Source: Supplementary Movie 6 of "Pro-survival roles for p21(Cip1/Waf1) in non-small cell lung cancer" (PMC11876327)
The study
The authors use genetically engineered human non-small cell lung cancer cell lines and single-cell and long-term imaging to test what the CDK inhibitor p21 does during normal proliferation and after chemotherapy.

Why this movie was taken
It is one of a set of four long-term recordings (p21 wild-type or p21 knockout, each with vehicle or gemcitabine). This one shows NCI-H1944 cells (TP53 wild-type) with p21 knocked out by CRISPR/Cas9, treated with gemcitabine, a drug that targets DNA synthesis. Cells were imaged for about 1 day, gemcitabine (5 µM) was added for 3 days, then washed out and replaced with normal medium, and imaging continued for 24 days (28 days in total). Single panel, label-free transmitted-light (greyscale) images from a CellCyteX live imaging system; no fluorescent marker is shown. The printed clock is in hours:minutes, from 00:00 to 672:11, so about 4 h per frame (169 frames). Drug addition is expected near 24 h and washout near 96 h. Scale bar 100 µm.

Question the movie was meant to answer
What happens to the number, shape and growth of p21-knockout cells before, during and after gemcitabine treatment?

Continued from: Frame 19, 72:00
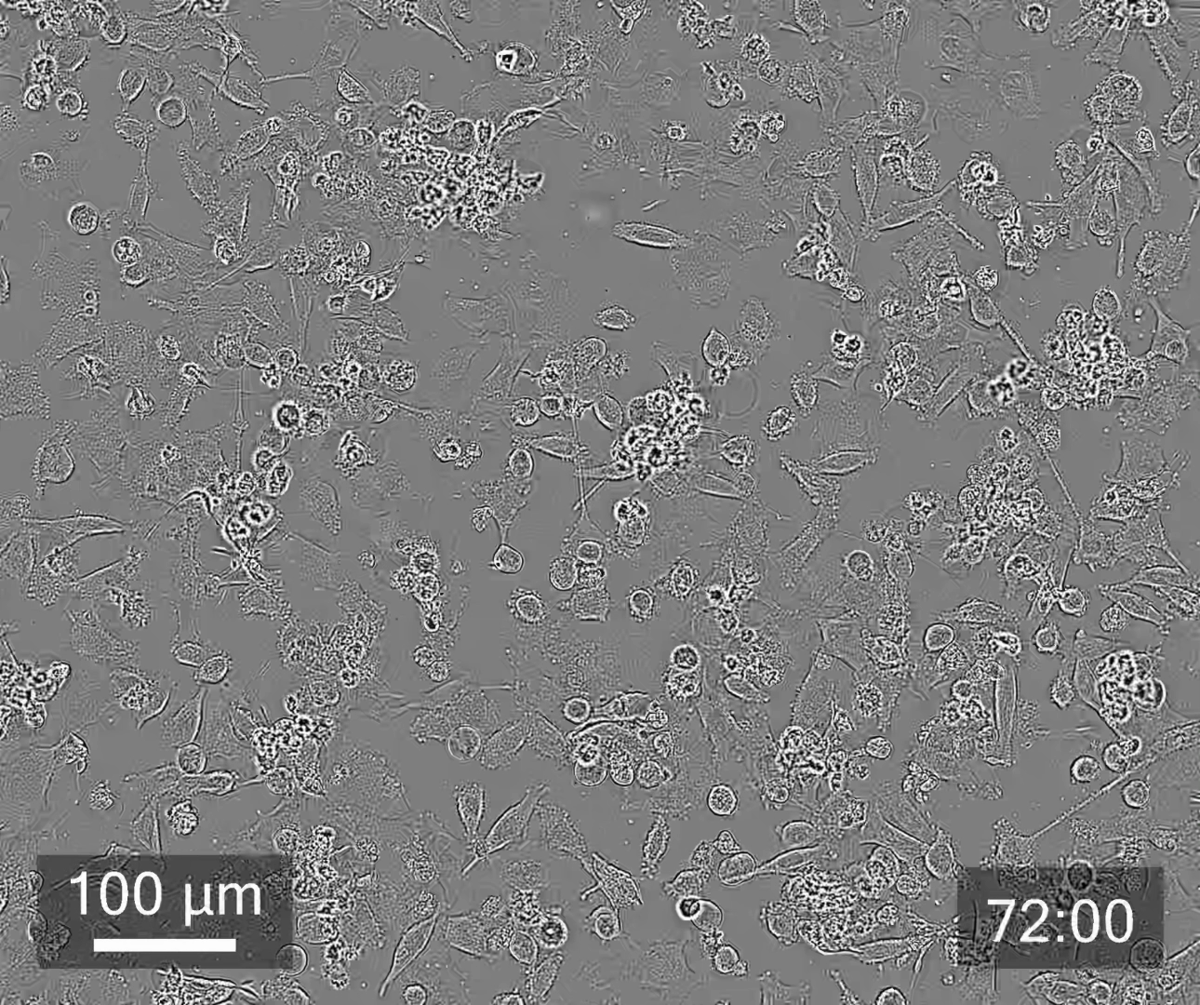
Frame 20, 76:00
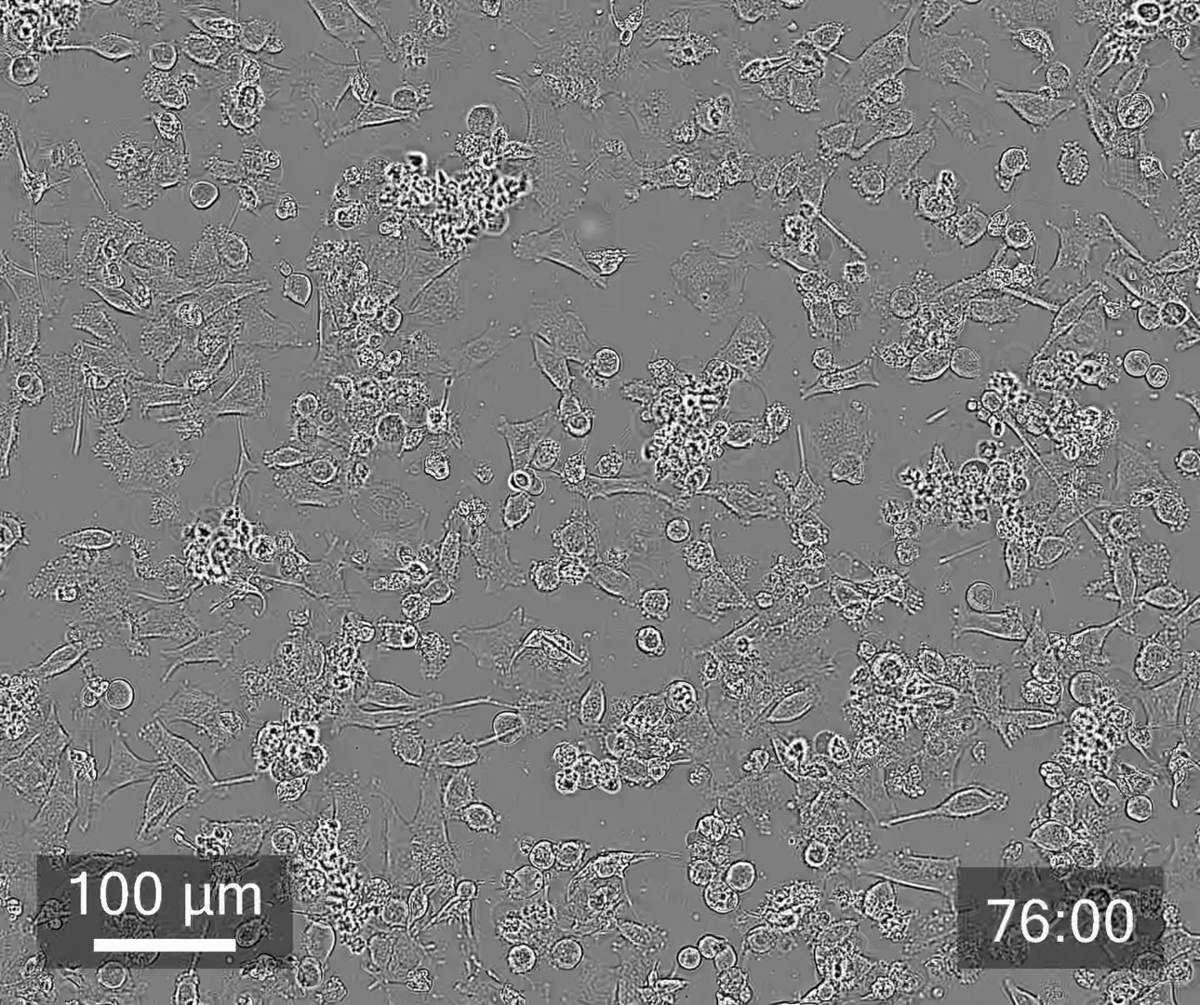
About 52 h into the expected gemcitabine exposure, the p21-knockout survivors are still separating and changing shape, and the strands between them are giving way. The strand over 100 µm long at lower right is no longer recognisable. Short straight rods now lie on bare substrate among the right-hand cells, at least one with no visible cell attached. This supports broken or abandoned tails, rather than growing processes. Nearby, a spindle trails a long tail into open space, so some survivors probably still adhere, contract and crawl, though its identity cannot be traced back.

Dying cells stay clumped: the upper-left-centre heap and the mid-culture mass persist, while lobulated masses at right and lower right have changed outline. Some large, smooth, pale spheres remain although contrast is sharper, so focus alone no longer explains them; late-death swelling or large blebs are plausible. Flat cells at left look more numerous, but sharper focus could reveal them, so this is not regrowth.

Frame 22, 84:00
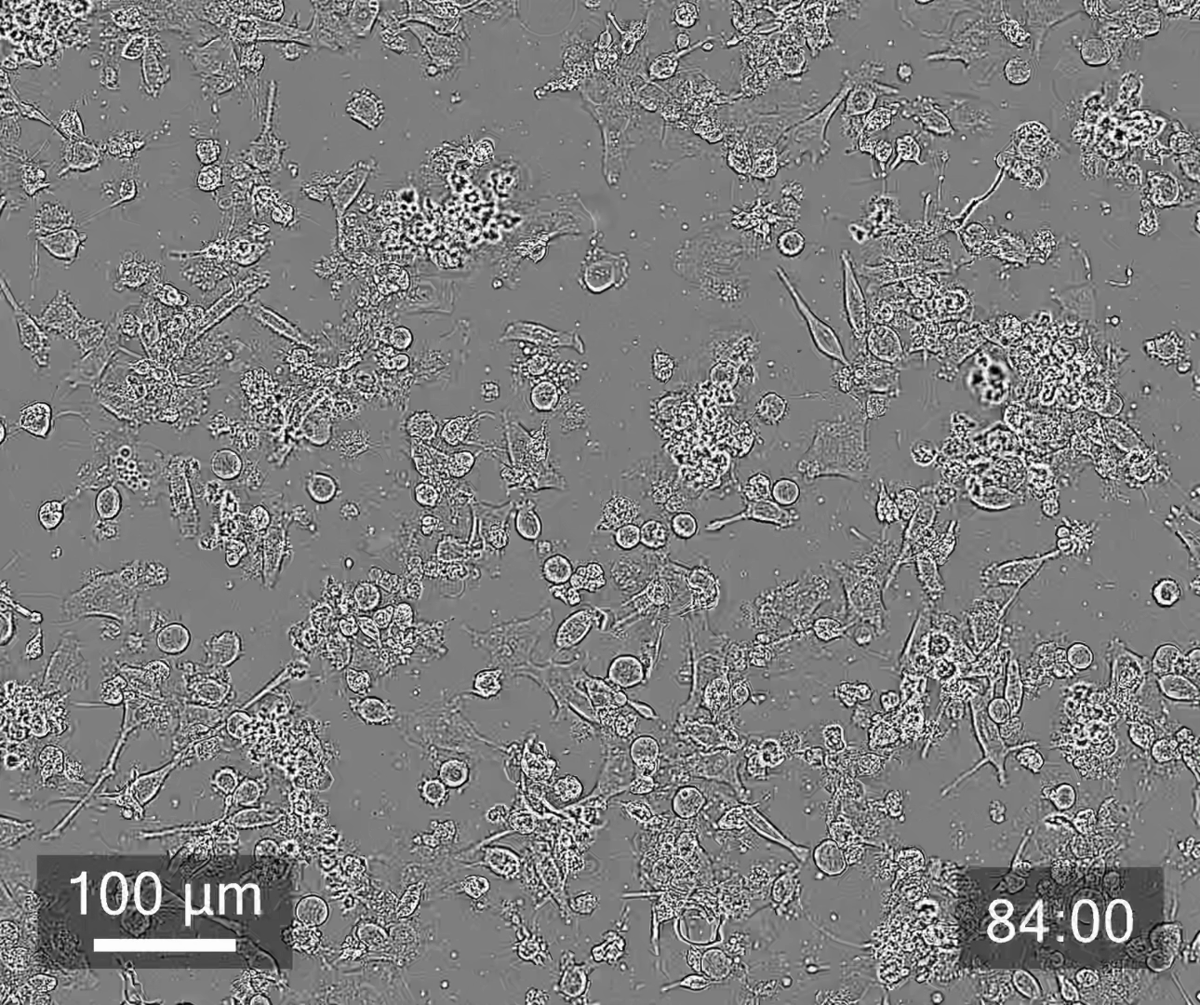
About 60 h into the expected gemcitabine exposure, attached p21-knockout cells are being lost faster than they are replaced. Spread and spindle-shaped cells still occupy much of the left side at 80:00, but by 84:00 many have given way to rounded bodies, granular remnants and bare substrate. This argues further against regrowth there. Small particles are also more widespread between cells, probably apoptotic bodies and fragments of cells that lysed late in death.

On the right, neighbouring lobulated masses join by 80:00 and stay together. A lower-right clump instead spreads out, then largely disperses, exposing elongated cells and one with branched processes. Several survivors now adhere through long, narrow arms, consistent with contraction from their former footprints.

The staggered loss could reflect cells reaching S phase at different times: without p21, G1 arrest should be weaker, so more cells could enter replication while the drug persists. Prolonged fork stalling followed by breakage is another plausible cause. These images cannot show cell-cycle phase.

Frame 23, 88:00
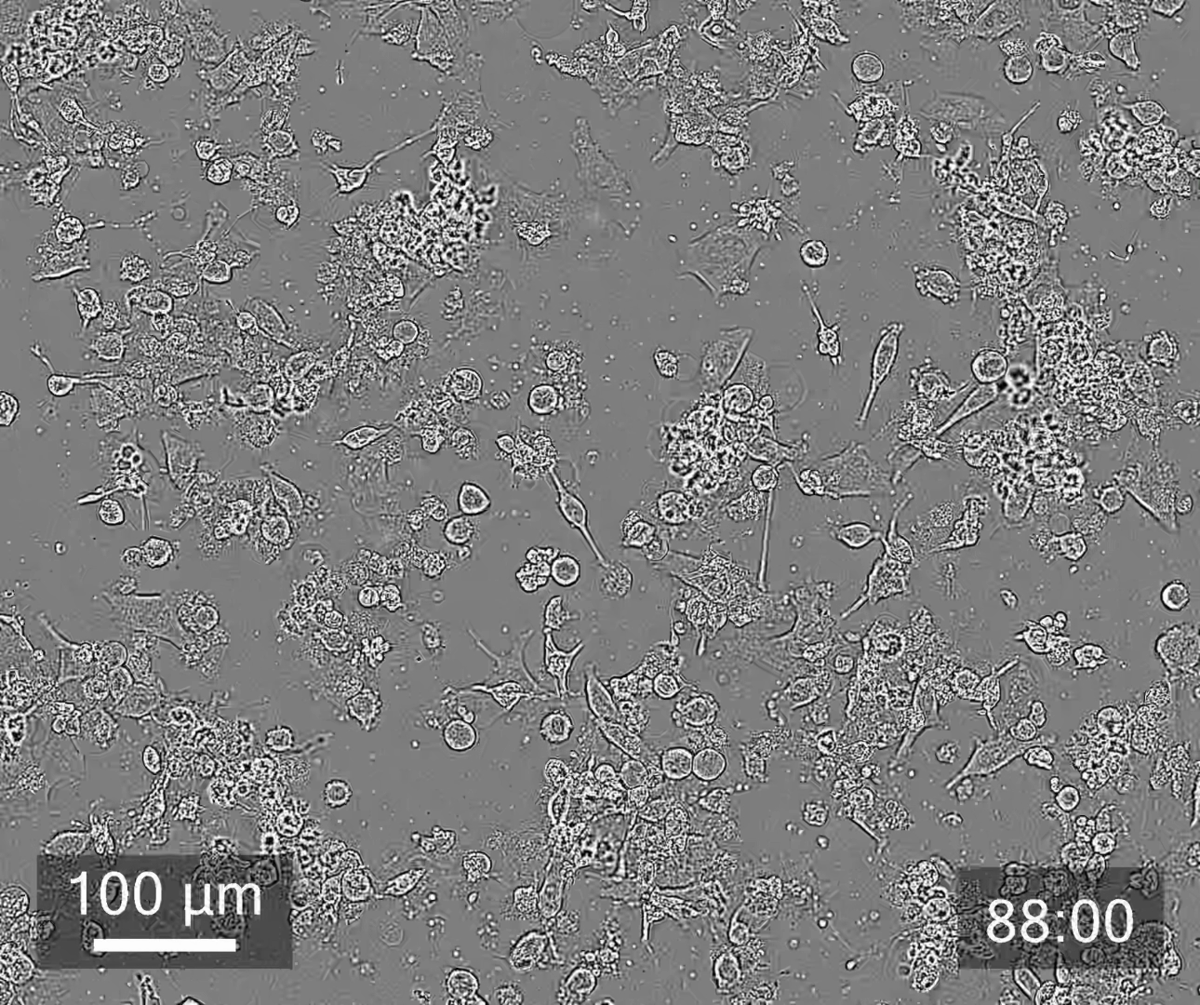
About 64 h into the expected gemcitabine exposure, individual p21-knockout cells take different paths: some collapse while others still adhere and remodel their shape. Above the centre of the culture, a smooth spindle at 84:00 has been replaced by a small lobulated body that still trails a tail in the same direction. It is probably the same cell, now blebbing as caspase-driven actomyosin contraction pulls it in, so this death takes no more than about four hours once visible.

By contrast, the branched cell at lower right has broadened between two arms that stay in place, and a flat granular cell nearby persists. Respreading needs working adhesions and actin, so retraction into narrow arms does not always commit a cell to death; my earlier contraction reading covers reversible changes too.

The large lobulated masses and scattered fragments remain, and a round cell near the mid-culture clump now ends a straight tail of about 70 µm. No clear mitosis or regrowth is visible.

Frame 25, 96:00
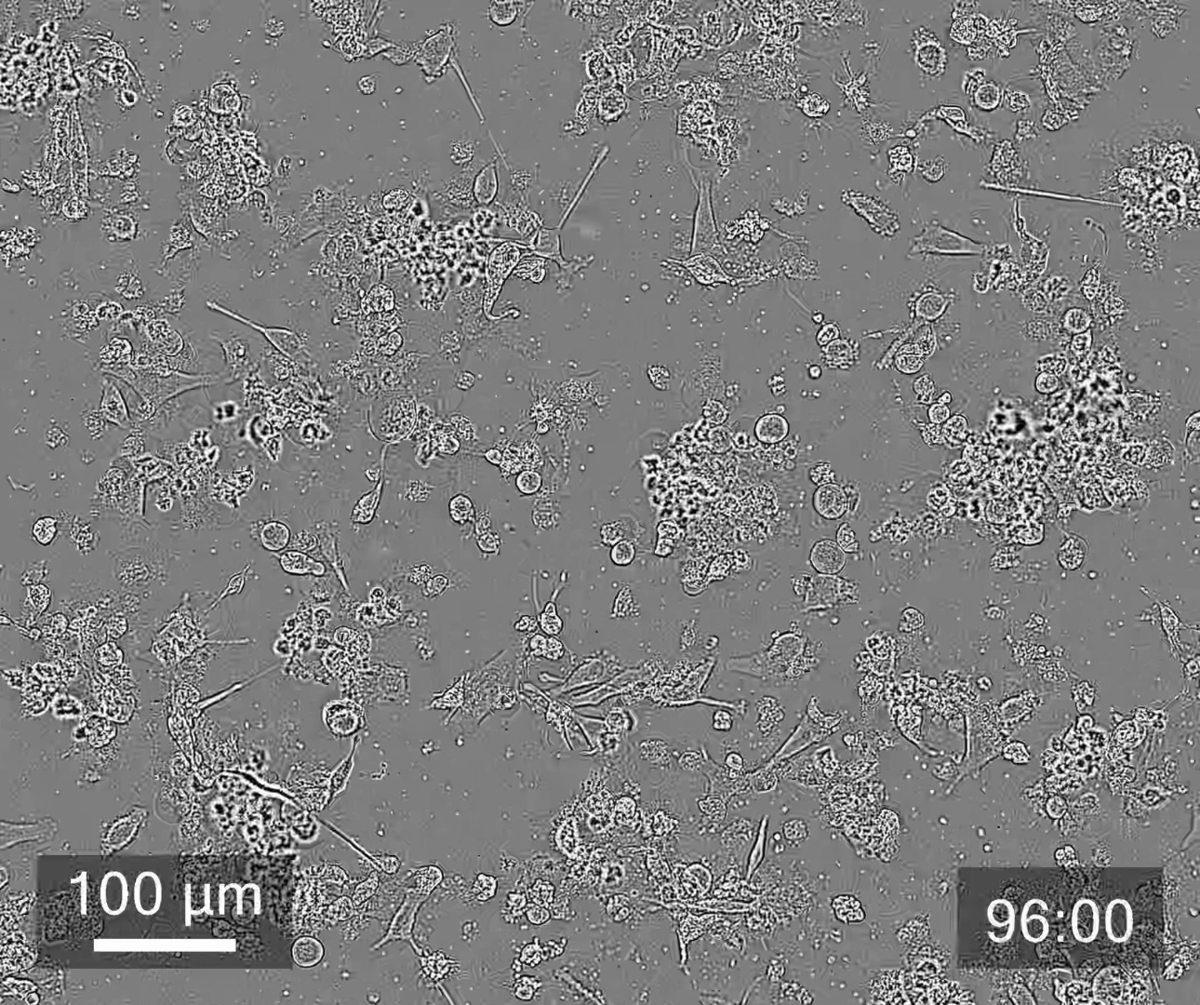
As the expected three-day gemcitabine exposure ends, p21-knockout cells continue to collapse, but a minority still adhere and remodel. At lower right, branched cells with narrow arms are still present at 92:00, though the broad cell of 88:00 cannot be matched to any one of them; by 96:00 mainly thin arms and granular bodies remain there. Its respreading at 88:00 therefore cannot be called either recovery or failure, but the group as a whole is losing spread cells. The touching round pair at lower centre is no longer recognisable and leaves no identifiable spread daughters.

Remnants are gathering: the separate right-hand masses draw together, the mid-culture clump gains a granular skirt, and bare substrate widens. By contrast, below the centre, a fan-shaped cell and several elongated cells become prominent by 96:00. Migration or respreading explains this better than division, which is not visible.

Drug withdrawal alone need not rescue these cells, because incorporated gemcitabine and broken forks can outlast it. The persistent loose heaps give no clear sign that medium exchange has yet cleared the culture.

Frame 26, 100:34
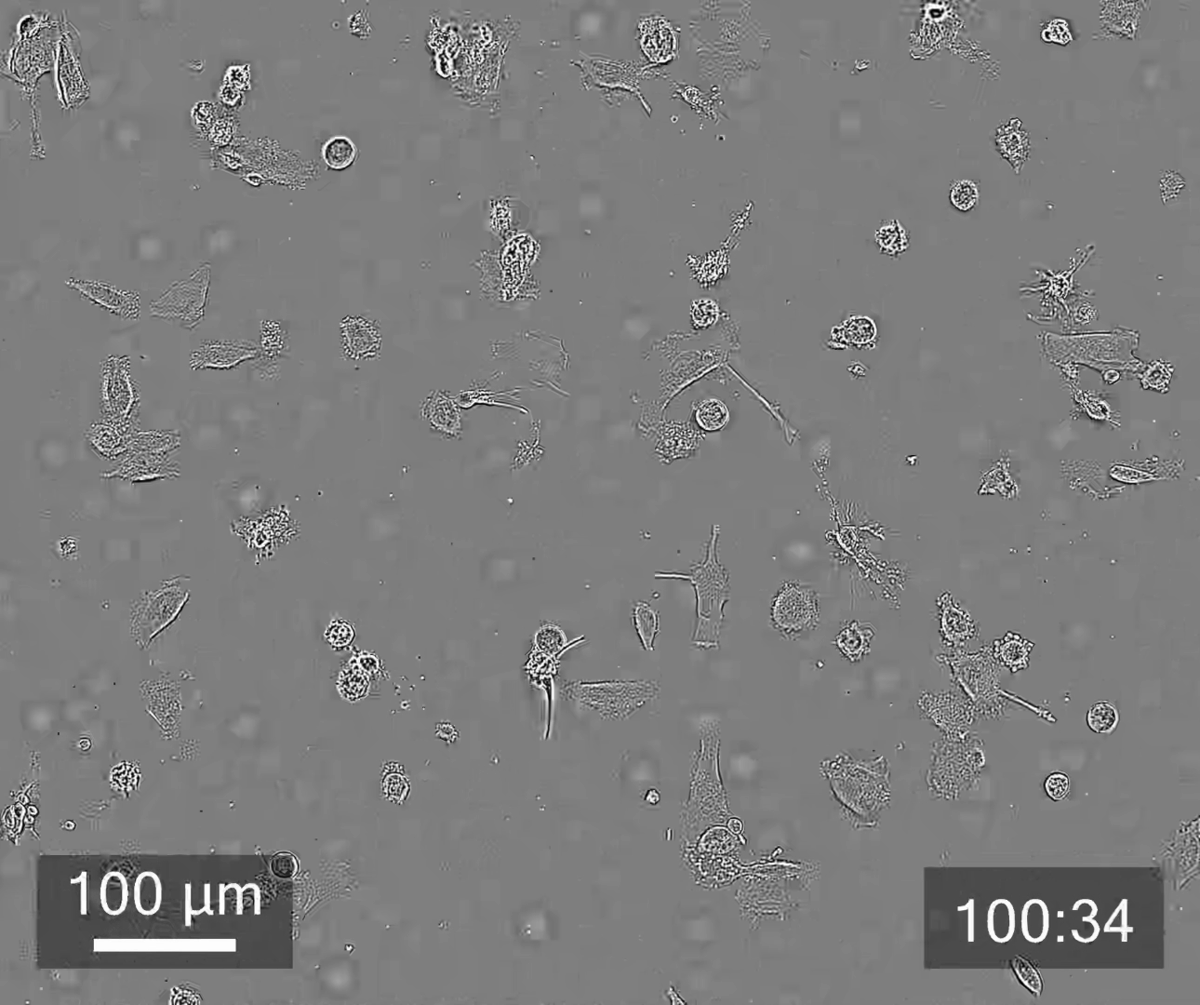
The medium exchange has separated anchored p21-knockout cells from the dead: nearly every lobulated heap and most of the fine debris vanish within one interval. The clock's extra 34 minutes also fits a pause for washout. This abrupt clearance is mechanical rather than a burst of death, and it supports the earlier view that the heaps were loosely held dying cells, although rinsing can also strip living cells with weak adhesions.

What remains is roughly 60–70 scattered cells and remnants on bare substrate, far fewer than in the day-two sheet. Some are broad and thin or still have long tails, so they retain adhesions. Others are rounded with knobbly, beaded margins, which could mean apoptotic blebbing or brief contraction after fluid shear and cooling. The smooth spheres could be dying or detaching cells. Because the field may have shifted, individual survivors cannot be matched across the wash.

This sparse population is the real baseline for regrowth; attachment now does not prove viability or proliferative capacity.

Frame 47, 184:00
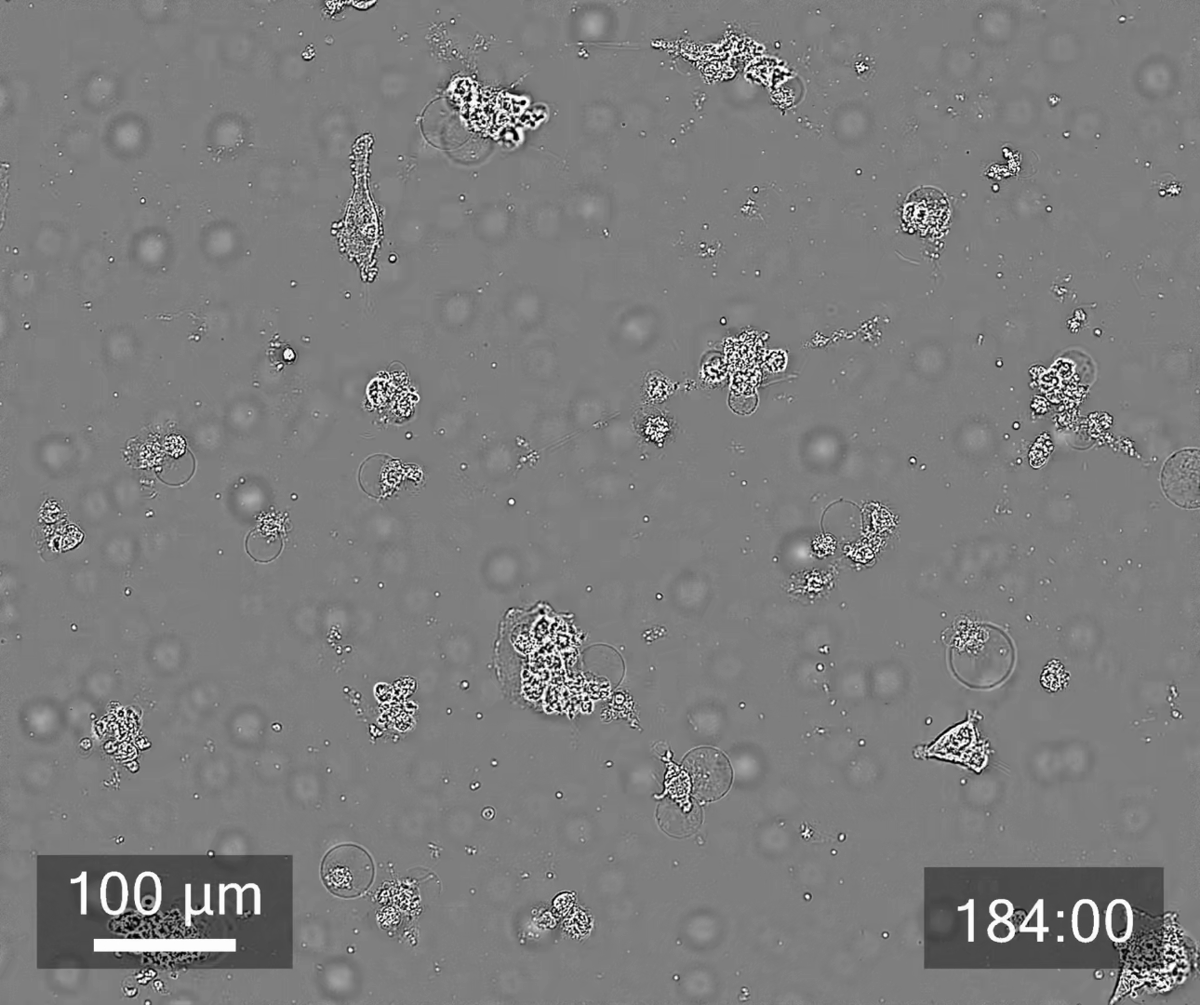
Removing gemcitabine does not rescue the p21-knockout cells: over about 88 h after the expected washout, the population falls from scattered attached cells to a handful, with no clear division or regrowth. Most spread cells collapse into lobulated remnants by about 144:00, and losses then slow because few living cells are left. Phosphorylated gemcitabine trapped inside cells and unrepaired forks probably sustain this delayed death. Loss of p21 may add to it by weakening arrest and p21's anti-apoptotic effects.

Many remnants then stay in place, some bearing thin-walled clear balloons, one from about 116:00 to the end of this interval, nearly 70 h. These probably form by secondary necrosis, as ion pumps fail and water swells the membrane, supporting the earlier failing-membrane reading. One death is caught closely: a broad, thin cell beside the central debris contracts by 168:00 and by 172:00 is a shrunken body between two clear balloons.

A few cells still look alive. A spindle at upper left shortens by 168:00 and re-extends by 184:00, and a second fan-edged cell under the central debris moves, gathers the debris into one clump and still shows a lamella at 184:00. Triangular and large granular cells also remain at lower right. These cells keep working adhesions, but show no sign of proliferating.

